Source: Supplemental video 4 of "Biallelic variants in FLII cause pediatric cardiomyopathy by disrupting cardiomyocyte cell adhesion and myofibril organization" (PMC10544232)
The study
The authors take rare variants of FLII, an actin-regulating protein of the gelsolin family, found in children with early-onset dilated cardiomyopathy. They put matching changes into the zebrafish flii gene with CRISPR/Cas9 and examine the larval heart.

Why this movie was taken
It is one of three high-speed recordings (videos 2-4) used to measure heart function at 120 hours postfertilization. The genotypes compared are wild type, flii S449fs/R1158W and flii R1230C/R1230C. From the order in the paper this one is probably flii R1230C/R1230C (homozygous missense, family 3), but neither caption nor frames confirm it. Single bright-field view, no fluorescent marker, labels, clock or scale bar. The larva is anaesthetised in Tricaine and mounted ventrally in agarose. Recordings were made at 150 frames/s for 10 s; the file repeats frames (1515), so its playback speed is uncertain. The authors outlined the ventricle at end-diastole and end-systole in such recordings.

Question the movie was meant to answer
How does the ventricle beat in this larva, in rate, rhythm and change of size between filling and contraction?

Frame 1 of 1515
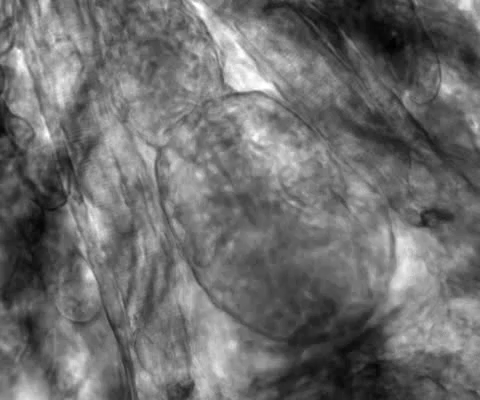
The larval heart pumps blood through two chambers in series: the atrium fills the ventricle through the atrioventricular valve, and the ventricle ejects into the elastic bulbus arteriosus toward the gills. At this age, pacemaker cells at the venous inflow normally start each beat; excitation crosses the atrium, pauses at the atrioventricular canal, then triggers calcium release and sarcomere shortening in the ventricular myocardium. FLII regulates actin, so altered FLII could plausibly disturb the thin filaments or wall architecture that turn this signal into force. The recording tests the outcome, namely how regularly and how far the ventricle shortens.

The large oval chamber is most likely the ventricle, bounded by a thin, smooth wall and narrowing at its anterior end toward what is probably the outflow. Its mottled interior fits blood cells overlying inner muscle ridges (trabeculae), though without a label I cannot separate them, and part of the atrium may overlap it at depth. The chamber looks rounded and distended, suggesting it is full or nearly so, but one frame cannot separate end-diastole from a weakly emptying ventricle. The clear pericardial spaces beside it are narrow, so gross oedema is not evident in this view.

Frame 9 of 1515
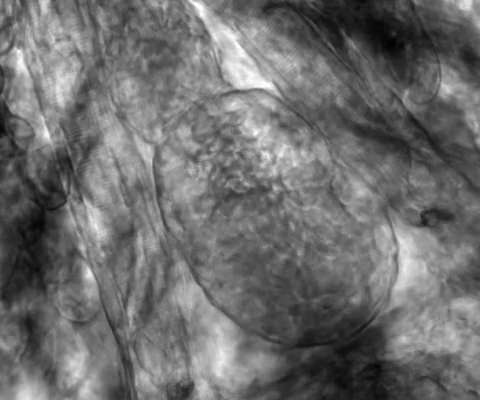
The ventricle is probably in the last part of filling: its relaxed wall is yielding as blood enters, so the chamber was not quite full in the opening frame, as I had allowed it might be. The posterior wall moves outward and the two sides spread slightly, while the anterior attachment near the probable outflow barely shifts. Most of this expansion comes early; by the end the outline is nearly steady, which fits filling pressure coming into balance with the stretch of the wall, near end-diastole.

The lumen also becomes more granular, especially toward the anterior end. This is probably blood cells arriving or slowing enough to be resolved, although a shift in focus or the poorer image quality of the opening frame could contribute. No inward wall motion has begun, so these frames do not yet test contractile force. A late atrial push may be driving the filling, but I cannot identify atrial contraction here.

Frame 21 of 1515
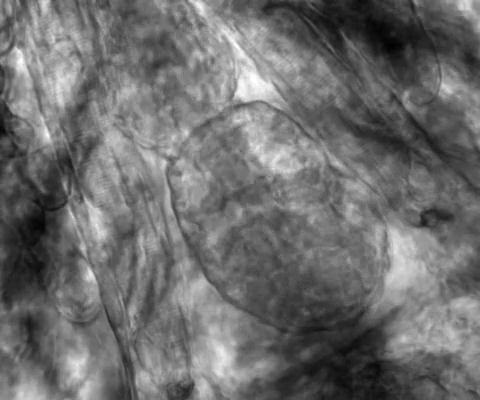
The ventricle has passed end-diastole and is now contracting. After a brief near-plateau its posterior, lateral and anterior walls all move inward, so this is shortening of the myocardium rather than the heart merely shifting. Calcium-triggered sarcomere shortening probably drives it; both visible axes have fallen by roughly a tenth so far, and since the wall is still creeping inward this need not be end-systole. The coarse grain of blood cells smears out as contraction starts and then largely disappears. As it begins to fade, cells at the anterior junction drift out toward the neighbouring chamber, which fits ejection.

That thin-walled chamber on the ventricle's anterior side expands over the same interval, its free edge bulging into the pericardial space. It is probably the bulbus arteriosus stretched by ejected blood. In other fish this non-contractile chamber works as a windkessel, expanding elastically in systole and recoiling afterward [PMC8596013]. An atrium refilling while the ventricle contracts would also swell now, so this one phase cannot settle its identity. In a companion recording from the same study, however, the chamber that behaves as the atrium lies on the other, posterior side of the ventricle, largely behind it.

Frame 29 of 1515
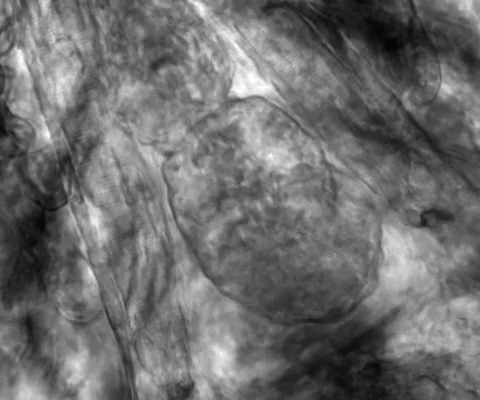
The ventricle is near end-systole, and force is probably starting to decline. Its posterior and one lateral wall still move inward, but the anterior wall and the opposite lateral wall near the junction now move outward. The whole chamber therefore shifts toward its neighbour and hardly gets smaller, so little further shortening has been added: the visible area is now about a quarter below its full value.

The neighbouring chamber has stopped expanding. Its free edge draws back, enlarging the clear pericardial gap, while the ventricle's area stays almost flat. A chamber emptying into the ventricle should enlarge it, so this fits an elastic bulbus recoiling once ejection ends; blood cells inside it drift away from the ventricle, toward the gills. Coarse grain reappears in the anterior and central ventricle, probably because blood left there has slowed enough to be resolved. For a moment cells just inside the junction move into the ventricle. This may be a small backflow before the outflow valve closes, or a swirl, since the valve itself is not resolved. The probable wild-type recording shows a similar brief reversal, so it need not be abnormal.

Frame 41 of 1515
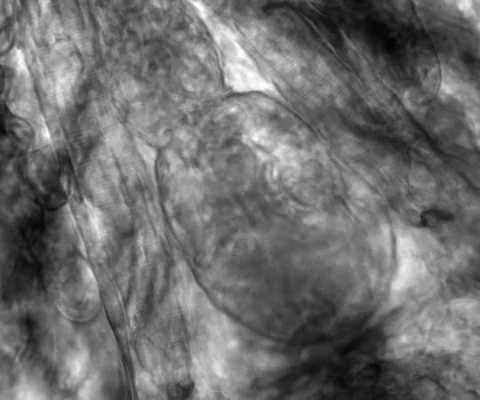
The ventricle is refilling. Its size barely changes at first, as expected while force declines before inflow dominates. Then its posterior and both lateral walls move outward, mostly in one late, rapid step lasting about an eighth of a beat. Both axes lengthen by about a tenth, recovering most of what contraction removed. The same myocardium is therefore both shortening and yielding again, though one beat says nothing about rhythm.

The neighbouring chamber's free edge withdraws further early in this interval, but most of its retraction is over before the ventricle's rapid step, and it hardly moves during the step. It is therefore unlikely to supply the filling, which strengthens the reading as a recoiling bulbus. The rapid step probably comes from an atrium hidden behind the ventricle, since in the companion recording a posterior chamber empties exactly as the ventricle springs open. I cannot see that chamber here.

Coarse grain smears out in the central and posterior lumen during the expansion, while it stays resolvable beside the anterior junction. Flow is thus faster in the deeper lumen than at the junction, as expected if blood enters elsewhere.

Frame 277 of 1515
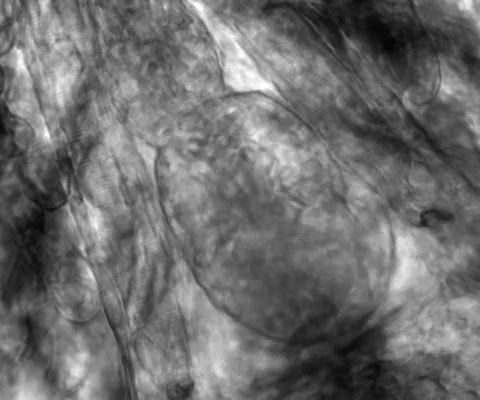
The ventricle has kept beating without visible drift: in the same rapid-filling phase it regains almost the same outline, so it shows no progressive dilation or failure to refill. One beat lasts about 39 file frames, and six such beats fit the interval since the last note, each close to the same length. This suggests a steady pacemaker with one-to-one conduction, although atrial beats are not visible. The recording of 10 s at 150 frames/s matches the file's length, so a beat takes about 0.26 s and the rate is roughly 230 beats/min.

In each beat the visible area falls for a little over a third of the cycle, and the posterior rim goes on creeping inward until about half. Both axes shorten by slightly over a tenth, as before. Force production therefore looks repeatable but modest; this recording alone, taken under Tricaine, cannot attribute that to FLII. The neighbouring chamber again bulges during ventricular contraction and withdraws after it, as a bulbus loaded by each ejection would. Blood grain again sharpens near end-diastole, probably as inflow slows.

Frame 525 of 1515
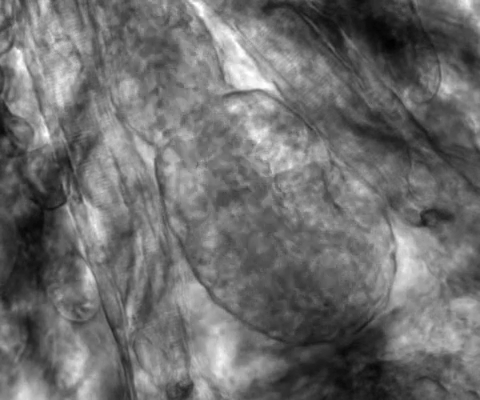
The ventricle still relaxes to the same outline and contracts by slightly over a tenth along both axes, so force and wall compliance show no run-down. A little over six beats fit this interval, with no visible slowing. It is now slightly later in phase than before: contraction has just begun and the outline is a few percent below full. If the third axis shortens like the visible ones, each beat would eject about a third of the volume, still modest.

The order of events within each beat separates the two chambers' roles. The ventricle contracts over a little more than a third of the cycle while its neighbour swells. It then stays near its minimum while the neighbour draws back, fills quickly only after most of that withdrawal, and pauses. An elastic bulbus would behave this way; an atrium driving the filling should empty as the ventricle expands.

Late in filling, blood grain is sharp in the anterior and central lumen as curved streaks, probably slow swirling left by inflow. It fades as the wall starts inward, and cells near the junction then move toward the neighbouring chamber. The loss of grain here therefore probably does mark the start of ejection.

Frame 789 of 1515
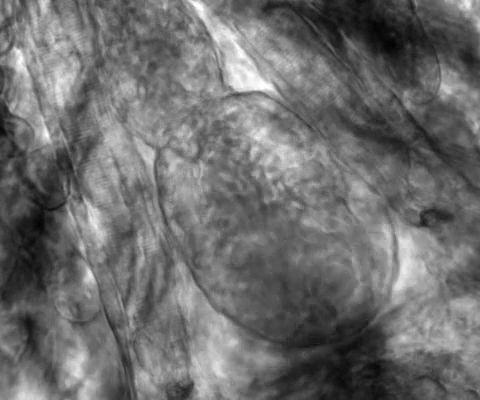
The ventricle is in a rapid filling step, and its pump cycle has not drifted. Nearly seven beats of about 39 file frames fit this interval, and they bring it back to the filling phase, so the rate estimate stands near 230 beats/min. Contraction still removes slightly over a tenth of the length and the wall recoils to the same full outline, so neither rhythm nor shortening shows run-down.

The sequence again argues against the neighbouring chamber as the source of filling. It withdraws, and the ventricle's anterior wall moves toward it, while the posterior rim is still near its minimum; the posterior rim springs outward only afterward. Blood grain stays sharp beside the junction while the posterior lumen is smeared smooth. The fastest flow is therefore deep or posterior, as expected if an unseen atrium fills the ventricle there. Just before this step, cells near the junction drift toward the neighbour rather than away from it.

A curved fold at the junction could be a leaflet of the outflow valve or a fold of the wall, and I cannot tell which. The doubled lateral wall may be motion blur or an inner contour seen beside the outer one; it is not evidence of thickening.

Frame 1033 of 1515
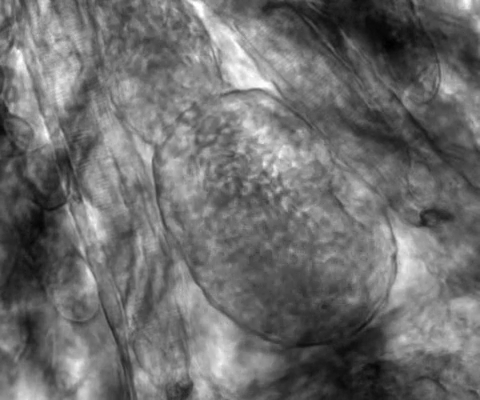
The ventricle is now resting near end-diastole, and its rhythm and stroke are unchanged: about six more beats of roughly 39 file frames fit the interval, and the wall returns to the same full outline after shortening by slightly over a tenth. The pacemaker and myocardium therefore show no fatigue or progressive dilation.

The beat is asymmetric. Shortening is spread over about a third of the cycle, roughly 90 ms, whereas most of the refilling comes in a sharp step lasting about an eighth, roughly 30 ms. Relaxed muscle being filled by a strong inflow would open this fast. Grain blurs during contraction and during rapid filling, but sharpens between them. Near end-systole it shifts from beat to beat in the central lumen, so it is blood rather than fixed trabeculae, and the ventricle empties only partly.

Grain is also visible in the neighbouring chamber near ventricular end-systole, where it drifts away from the ventricle as that chamber draws back. This fits ejected blood slowing in a distended bulbus and being pushed onward by its recoil. The rounded bodies that sharpen inside the ventricle during filling are probably nucleated red cells, but they need not have come through this junction.

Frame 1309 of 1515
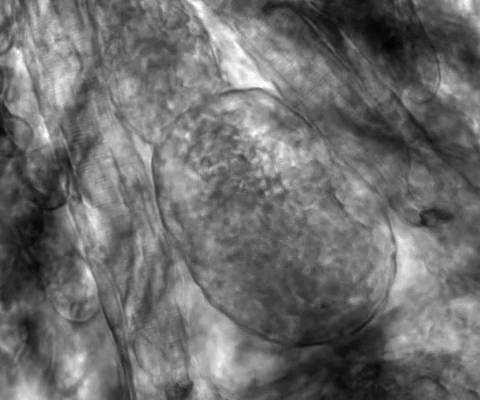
The ventricle is again resting full before its next contraction, with rhythm and stroke preserved. Seven beats of roughly 39 file frames fit this interval, and the wall regains almost the same outline, as expected of steady pacing and one-to-one conduction. At 150 frames/s each beat lasts about 0.26 s, near 230 beats/min.

The latest contraction again shortens both axes by slightly over a tenth. Because the beat is so regular, its stages can be compared across many beats, and they show the true minimum as a short plateau rather than a brief peak that might be missed.

During contraction the boundary between the chambers is a continuous line over most of the junction; it fades as the neighbouring chamber withdraws. This is probably the ventricle's base wall, drawn down into profile by contraction, rather than a valve closing. Toward its lateral end the line fades out near a small hook of wall, where an outflow opening could lie, but the opening itself is not resolved.

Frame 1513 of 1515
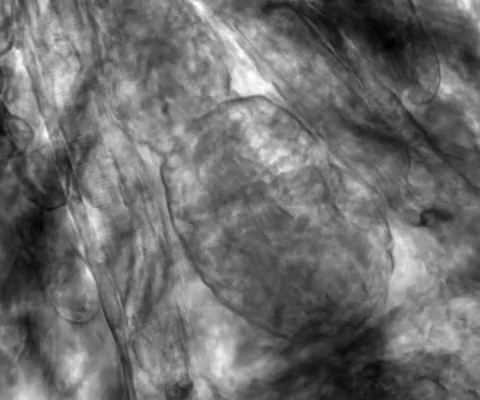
The ventricle is about midway through another contraction, so the recording ends mid-beat with its pump cycle intact. About five beats of roughly 39 file frames fit this interval. Across the file that is about 38 beats in 10 s, near 230 beats/min. Every beat is close to the same length, within about one frame of the mean, and wall excursion at the end matches that at the start. This fits stable pacemaking and conduction.

In the last full beat both axes shortened by slightly over a tenth, then recovered. The wall's inward motion now goes with loss of the blood grain that was sharp at end-diastole, probably because cells accelerate toward the outflow, and the neighbouring chamber has begun to swell as it would when receiving them.

A small hooked fold appeared at the lateral lip of the junction while the neighbouring chamber withdrew, then was lost during rapid filling. It recurs in the same phase of each beat, so it belongs to the heart's motion. It could be an outflow-valve leaflet or a buckling wall, and does not show which valve this is. The movie thus shows regular rhythm with modest shortening; attributing that to FLII requires wild-type larvae measured in the same way.

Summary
The larval heart fills and empties a single ventricle in a steady, repeating cycle. In normal larvae, inflow pacemaker cells trigger the atrium, conduction pauses at the atrioventricular canal, and the ventricular myocardium then shortens. Here only the wall and blood movements are visible.

- First beat: The ventricle filled until about frame 9, contracted through frame 21, and reached a minimum that lasted from about frame 25 to 32. It refilled by about frame 41, mostly in one rapid late step.
- Outflow: The neighbouring chamber bulged as the ventricle shortened and drew back while the ventricle stayed at its minimum. Most of this recoil was over before rapid filling. Blood near the junction moved toward it as contraction began. It is therefore probably the bulbus arteriosus, which acts as an elastic windkessel in other fish [PMC8596013]. No label proves this.
- Inflow: The atrium is not identified here. In the companion recording that is probably wild type, a chamber behind the ventricle's posterior side empties exactly during rapid filling, so the atrium is probably hidden in this view.
- Whole movie: About 38 beats, one every 39.4 file frames, show nearly constant amplitude, so neither force nor compliance ran down. Frame 1513 catches a contraction about midway.

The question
The movie answers most of this. Rhythm is regular: intervals range from about 38.6 to 40.6 frames, without a dropped beat. Rate is about 230 beats/min, since the file's 1515 frames match 10 s at 150 frames/s.

Size change is modest. From fullest to smallest, the long axis shortens by about 13%, the short axis by about 12%, and the visible area by about 24%. Volume would fall by about a third if the unseen axis shortens like the short one. By a rougher outline, the probable wild-type ventricle loses about 31% of its area at about 240 beats/min. The difference points toward weaker shortening here, but it compares one larva with one, in different poses and with genotypes inferred from order, so it cannot be assigned to FLII.

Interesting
1. The junction end moves before the posterior wall. The anterior wall reaches its innermost position about a third of the way through the beat, the posterior-lateral rim at half or later, a lag of roughly 50 ms. The probable wild-type ventricle shows the same order, so this is probably not a mutant feature. It could be regional activation order, or the whole ventricle being pulled toward the outflow. The lag is fairly certain, its cause is not. Test: calcium or voltage mapping with membrane-labelled wall tracking.

2. Much blood probably stays in the ventricle. Grain at end-systole changes from beat to beat in the central lumen, so it is blood rather than fixed trabeculae. This fits incomplete emptying and could alter flow forces on trabeculae and valves. Confidence is fairly high that blood remains, low for how much. Test: a red-cell reporter with light-sheet imaging, compared with wild type.

3. Cells near the junction briefly reverse at end-systole, and a fold appears there. For a short time cells move into the ventricle while the bulbus recoils and a hooked fold stands at the lateral lip. This could be slight backflow as an outflow leaflet closes, or a swirl beside buckling wall. A similar reversal occurs in the probable wild type, so it may be normal. Confidence is low. Test: an endothelial reporter and red-cell tracking for backflow.

